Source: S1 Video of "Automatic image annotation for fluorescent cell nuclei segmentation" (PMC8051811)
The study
The authors film fluorescently stained nuclei of living cultured cells and test a way of producing training data for a neural network (StarDist) by computer instead of by hand. The trained network then finds and outlines each nucleus.

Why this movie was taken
It shows nuclei segmentation over a long live recording. The cells are Madin-Darby Canine Kidney (MDCK) cells; the caption does not name them, but the 91 images over 15 h match the MDCK recording in the text. DNA is stained with SiR-Hoechst, a far-red dye, shown in grey; verapamil was added to improve the signal. Yellow lines are the regions of interest drawn by the segmentation, with no post-processing of the image data. They are computed, not a stain. The caption does not say whether the network was trained on automatic or manual annotations. Single panel, widefield, 20x air objective, one frame every 10 min, clock from 00:00 to 15:00 h. Scale bar 100 µm.

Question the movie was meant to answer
How do the yellow outlines correspond to the nuclei over the recording, and where, if anywhere, do they differ?

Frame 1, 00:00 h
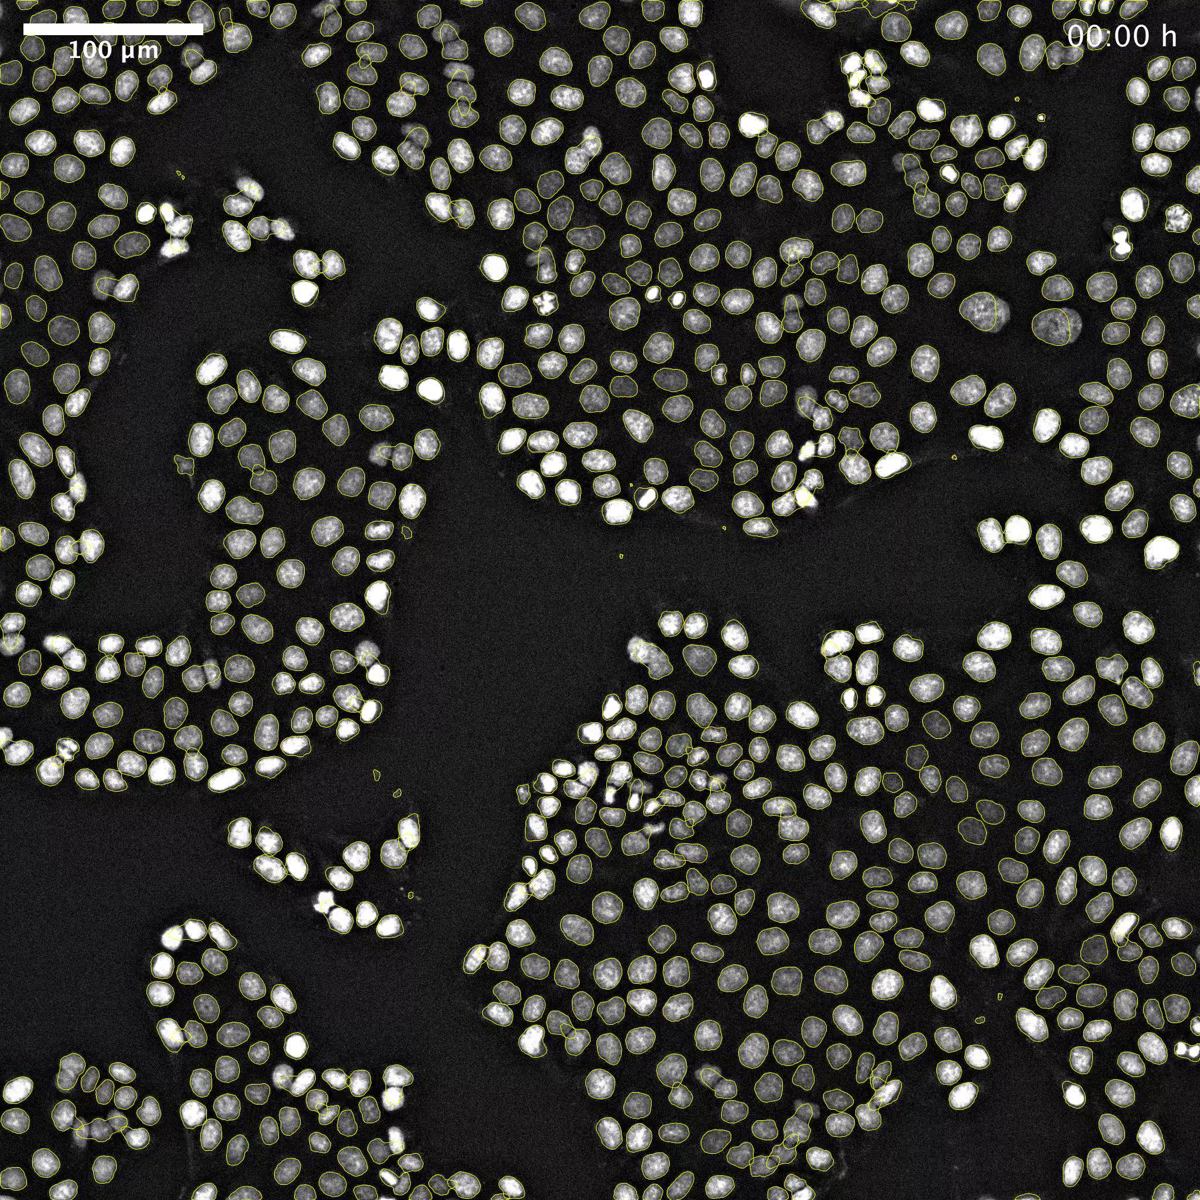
These MDCK cells are kidney epithelial cells that grow as cohesive islands, joined by cell-cell junctions, and normally spread and divide until the islands merge into a continuous sheet. SiR-Hoechst binds the minor groove of DNA, so only nuclei show; cell borders must be inferred. Verapamil probably helps by blocking the efflux pumps that would otherwise export the dye. The recording tests whether computed outlines can follow each nucleus as cells move, crowd and divide.

The culture is now subconfluent: large islands face cell-free gaps that the epithelium could later close. Interior nuclei are mostly oval, separate and mottled by denser chromatin, as expected in interphase. A few compact, very bright figures suggest condensed chromatin, either mitotic or dying. Many nuclei at island margins are brighter than interior ones, perhaps because exposed cells take up more dye or have thicker, rounder nuclei; brightness alone does not report DNA content.

Most separated nuclei, bright or dim, carry one closely fitting outline. Agreement weakens where nuclei touch or overlap, with small extra outlines bridging neighbours, and where blurred nuclei, probably lying above the focal plane, are only partly enclosed. Two unusually large nuclei, nearly three times the usual area and possibly polyploid, are outlined only over their larger part, leaving a crescent of chromatin outside, and some tiny outlines in the gaps enclose no recognisable nucleus.

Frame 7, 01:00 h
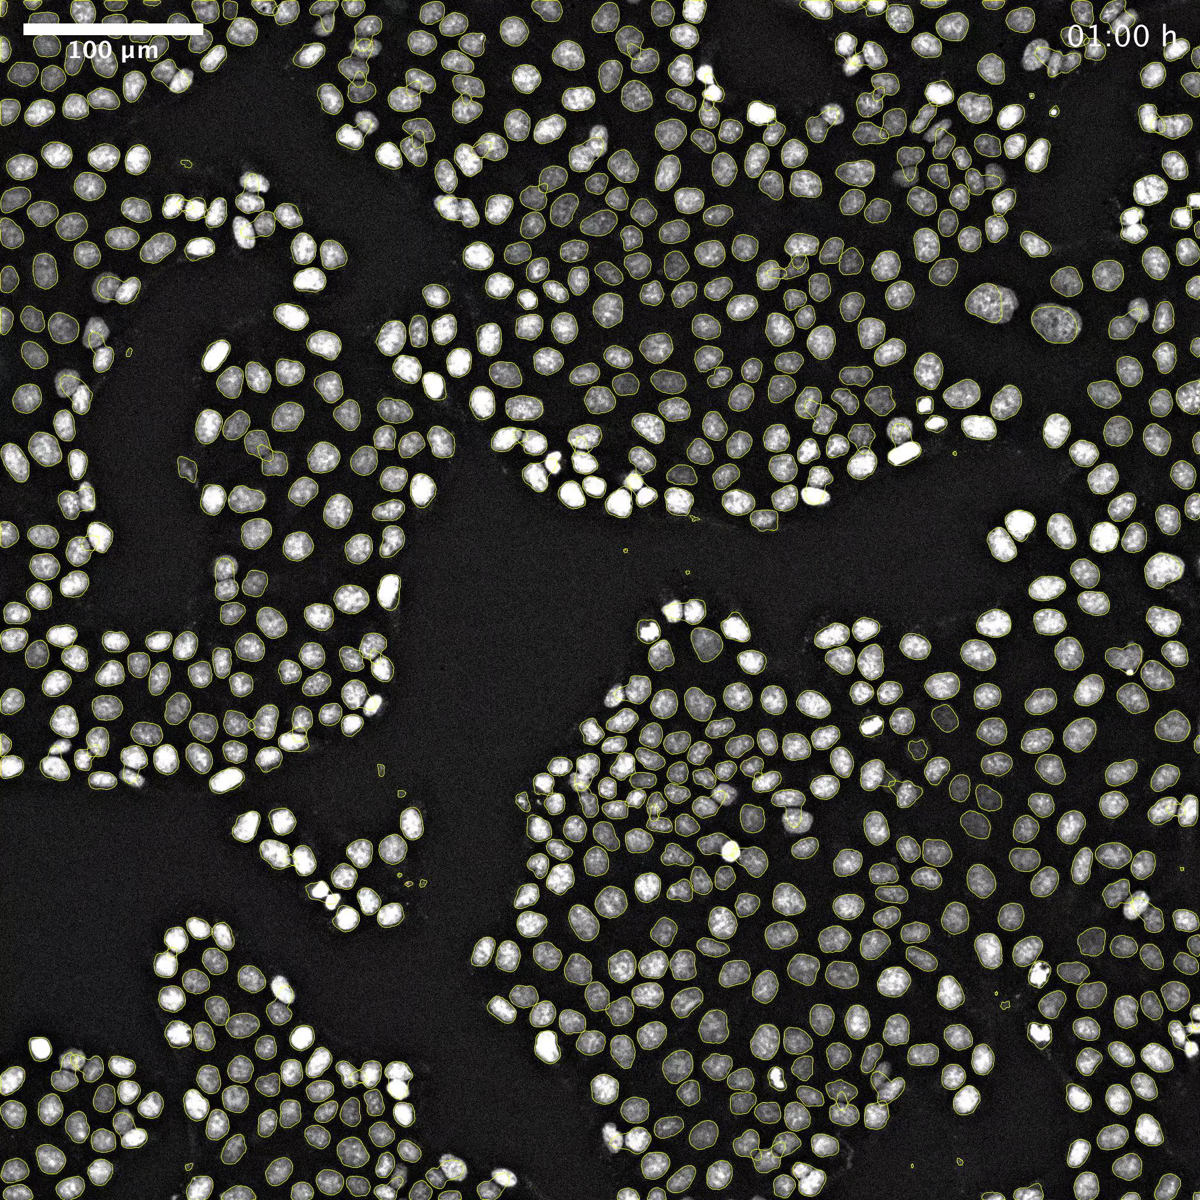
The islands are rearranging slowly while individual cells pass through mitosis much faster. Most nuclei move less than their own length, and the large gaps stay open, although together they have already lost about 8% of their area. The clearest migration is at the upper edge of the left gap, where bright edge nuclei edge outward together and the left island's tip closes up with a loose cluster, forming a nearly continuous strand. This fits cohesive cells crawling as a group, although lamellipodia and junctions are unlabelled.

Several paired or bar-like condensed figures seen at the start have gone, and others have appeared elsewhere, as expected if mostly dividing cells complete mitosis within the hour. A small, round, intensely bright body, about 9 µm across, appears in the lower island between 00:40 and 00:50. No nucleus was condensing there: the two neighbouring nuclei stay intact beneath it. A similar sphere lies in the adjacent gap at 00:40 only, so this is probably a dead cell that drifted onto the epithelium rather than one dying in place.

Outlines keep following most separate interphase nuclei. Mismatches persist at overlaps, and the large nuclei are still outlined only in part. Some small outlines in the gaps come and go while others stay in place, so they are probably detections of background and debris rather than cells.

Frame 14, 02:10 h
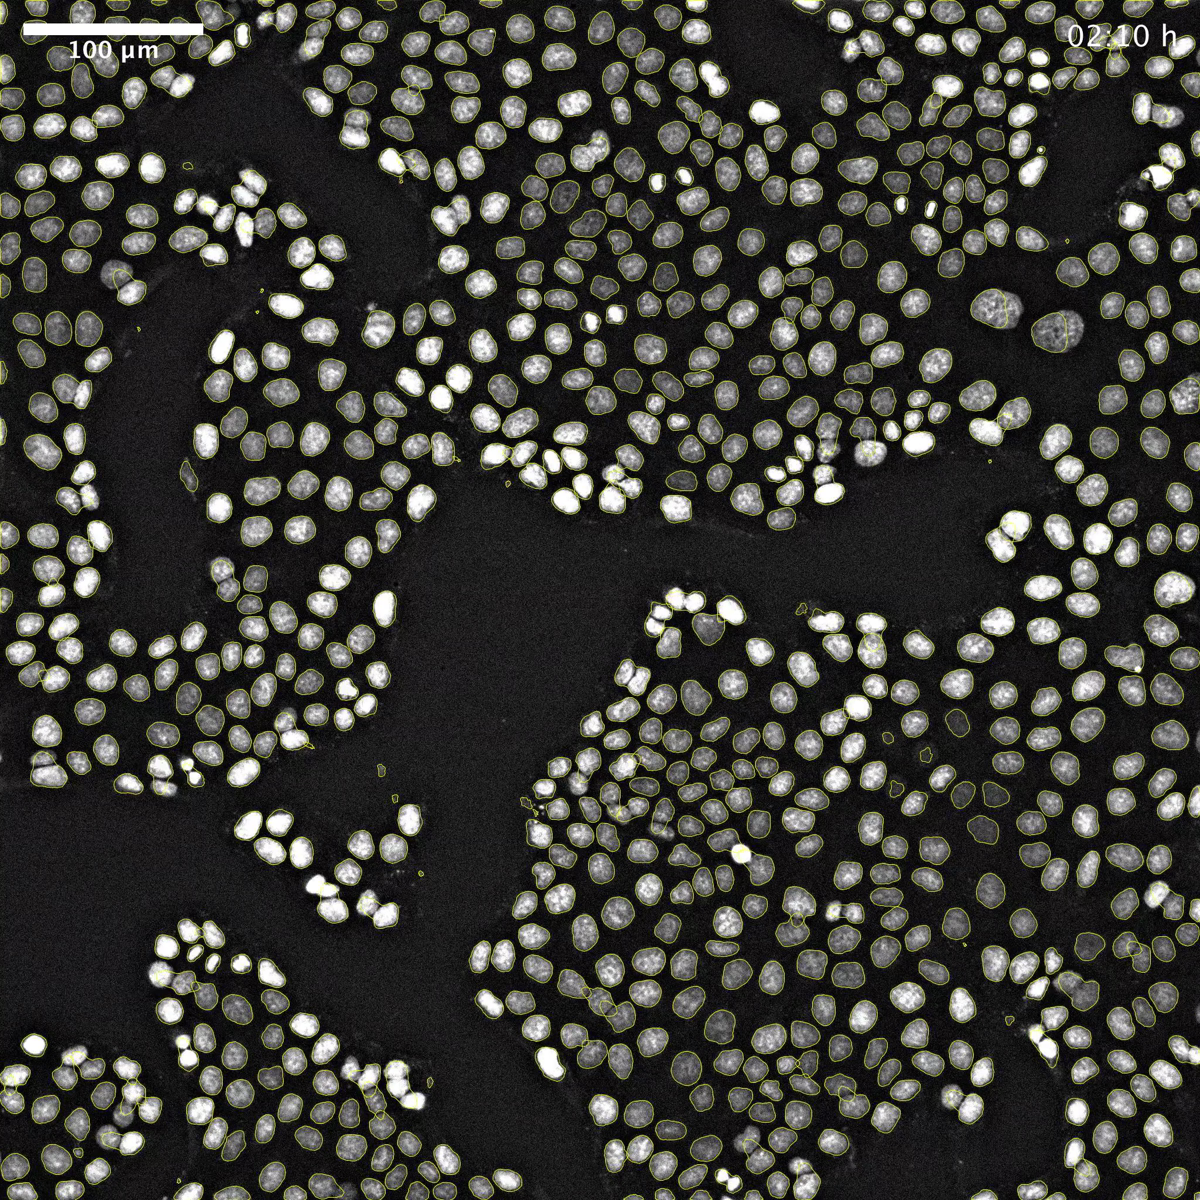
The epithelium is adding cells by division while its islands shift only slightly. In the interior of the upper island, a condensed figure at about 01:40 is replaced by two small, bright bodies by 02:10. Chromatids have probably separated within half an hour, and the daughters have not yet fully decondensed. Two similar close pairs have appeared higher in the same island, so division is not confined to the margins. Most such daughters already carry separate outlines.

The intensely bright round body in the lower island has neither split nor dimmed, which favours dead, pyknotic chromatin over normal mitosis, although an arrested division remains possible.

The large gaps remain open. Within the left island, touching nuclei have moved apart and now have clean individual outlines, so overlap probably caused that error; crowded spots are still mis-segmented, and the large nuclei are still only partly enclosed.

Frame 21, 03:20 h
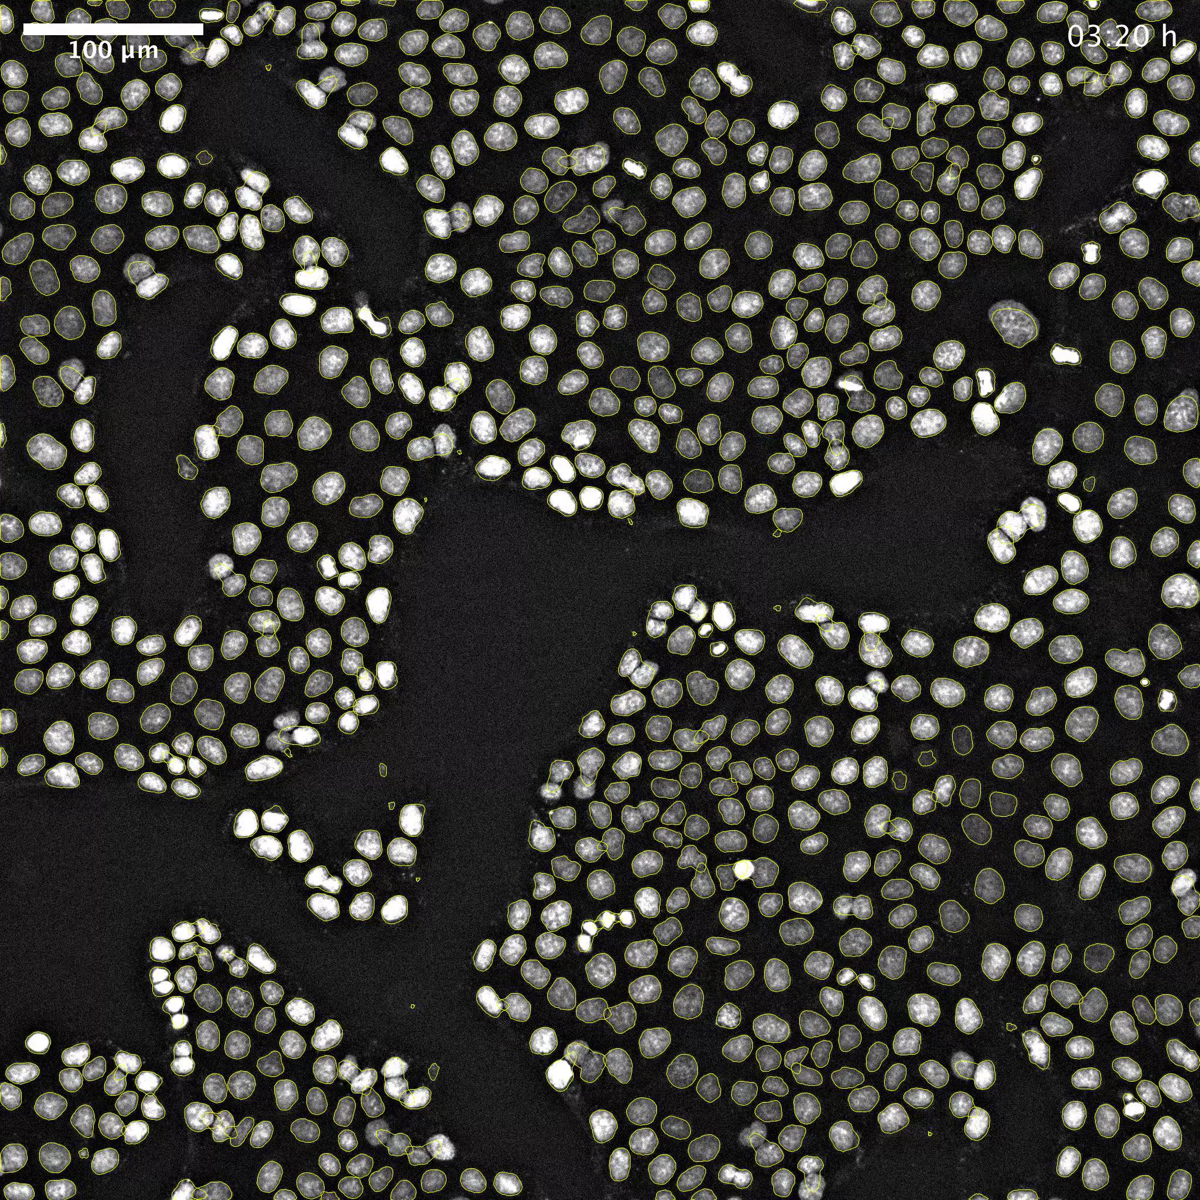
One of the two unusually large nuclei has entered mitosis, so that cell is still cycling. Its chromatin is intact at 02:40, coarsely speckled at 03:00, as expected for late prophase condensation, an irregular compact mass at 03:10, probably prometaphase, and a plate by 03:20. That plate covers about 80 µm², nearly twice the typical plate in this culture, which supports a larger than usual DNA content, as in a polyploid cell, although bright chromatin saturates the display and DNA content cannot be read directly.

Other cells divide asynchronously around it. At the tip of the lower island, a condensed bar at 03:10 is two separated chromatin bodies by 03:20, so anaphase takes less than one frame interval. The persistent bright round body has still not divided, further favouring pyknosis.

Condensation also eases segmentation: the outline missed part of the large nucleus before mitosis, but its compact chromosomes carry one complete contour. Crowded nuclei still receive bridging outlines, and the major gaps stay open.

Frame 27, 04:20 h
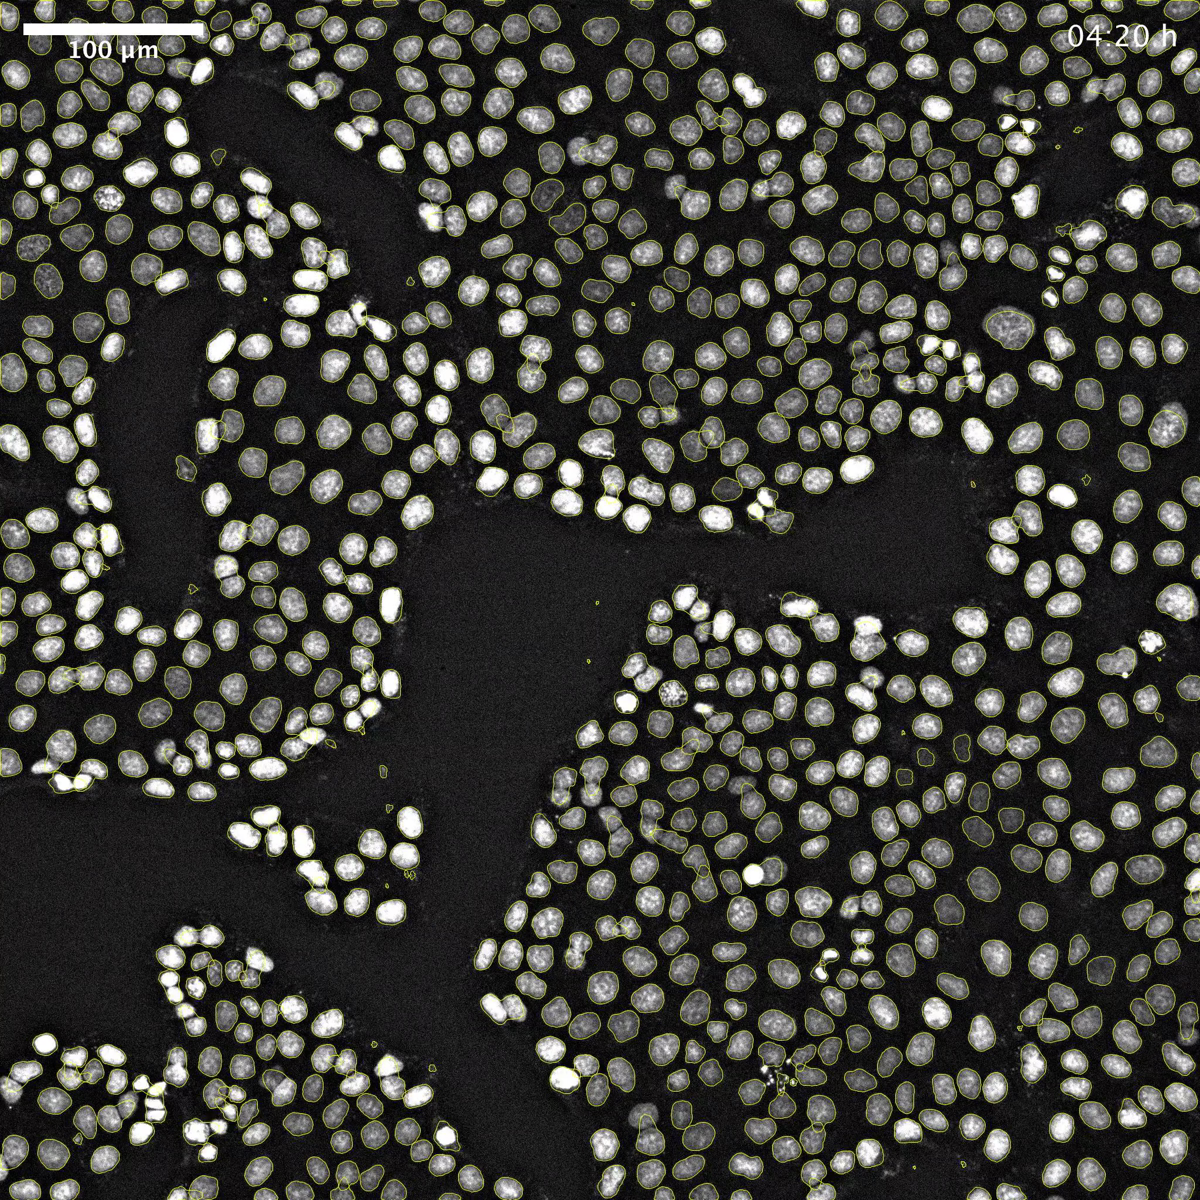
Division continues at an uneven pace. At the upper island's free edge, one nucleus becomes speckled by 03:40, as in prophase, condenses into a compact bar by 03:50 and is two chromatin bodies by 04:10. The large nucleus that had entered mitosis also completes division: its plate, still compact at 03:30, broadens at 03:40, probably in early anaphase, and has split by 03:50. Its two daughters are mottled and unusually big by 04:20, so chromatin decondenses within about half an hour and the daughters probably inherit a large genome. Two newly speckled nuclei, one in the left island and one in the lower island, are probably entering prophase.

In the lower island, a cluster of tiny bright fragments appears between 04:00 and 04:20, probably a nucleus breaking up in apoptosis (karyorrhexis). The older round bright body stays intact, so if it is pyknotic it has not fragmented.

Separated daughters usually receive their own outlines, but the fragments carry several tiny ones, so one dying cell could be counted as many. The epithelium has more than halved the gap at the lower island's lower-right edge, while the widest gaps remain open.

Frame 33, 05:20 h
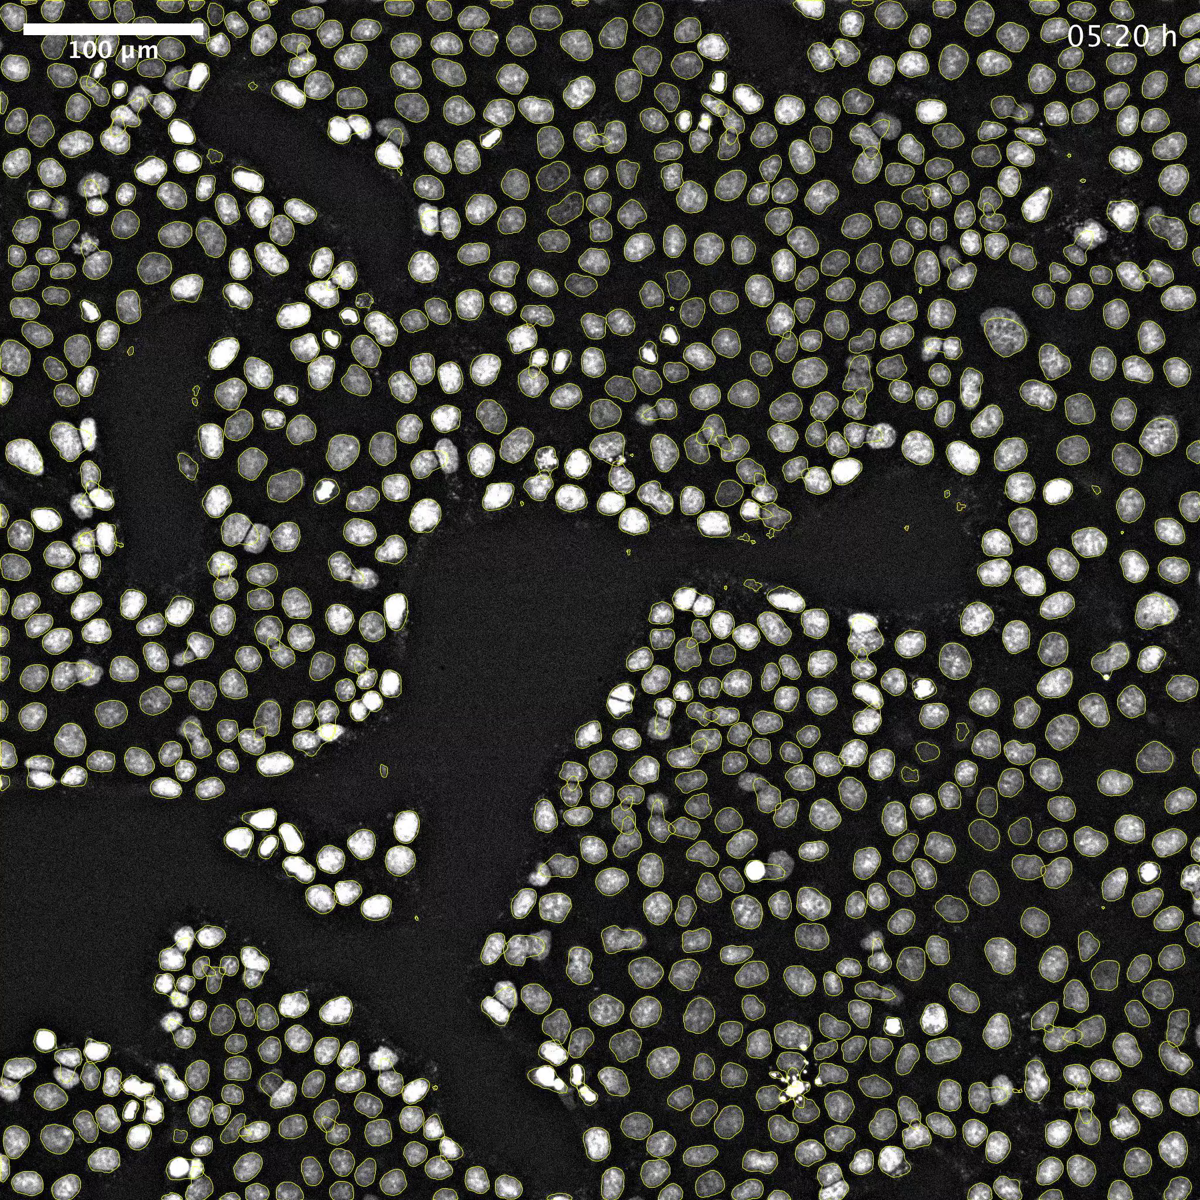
The epithelium is adding and losing single cells while it closes its smaller gaps. The space beside the upper right of the upper island has lost about a third of its area within the hour, and the one at the lower island's lower-right edge about two fifths, as rim nuclei approach one another, probably by crawling; the widest gaps change much less. In the interior of the upper island, one nucleus is speckled at 04:50, as in prophase, condensed by 05:00 and two bright bodies by 05:20, each outlined, so chromosome condensation to segregation takes about half an hour. Beside the small upper-right gap, two compact bright daughters expand and dim over the hour, as expected when chromatin decondenses after division.

The fragments in the lower island persist, grow brighter and gather around a larger clump, which strengthens the case for apoptosis; neighbours may be squeezing the remains together, although extrusion or engulfment cannot be seen. On the lower edge of the upper-right gap, a bright, mottled nucleus lies among scattered bright specks and overlaps a neighbour at 05:20, but it stays whole. The older round bright body remains intact.

The remaining very large nucleus has not entered mitosis and is still outlined only in part. Outlines remain unreliable on fragments, overlaps and debris along the narrow gap.

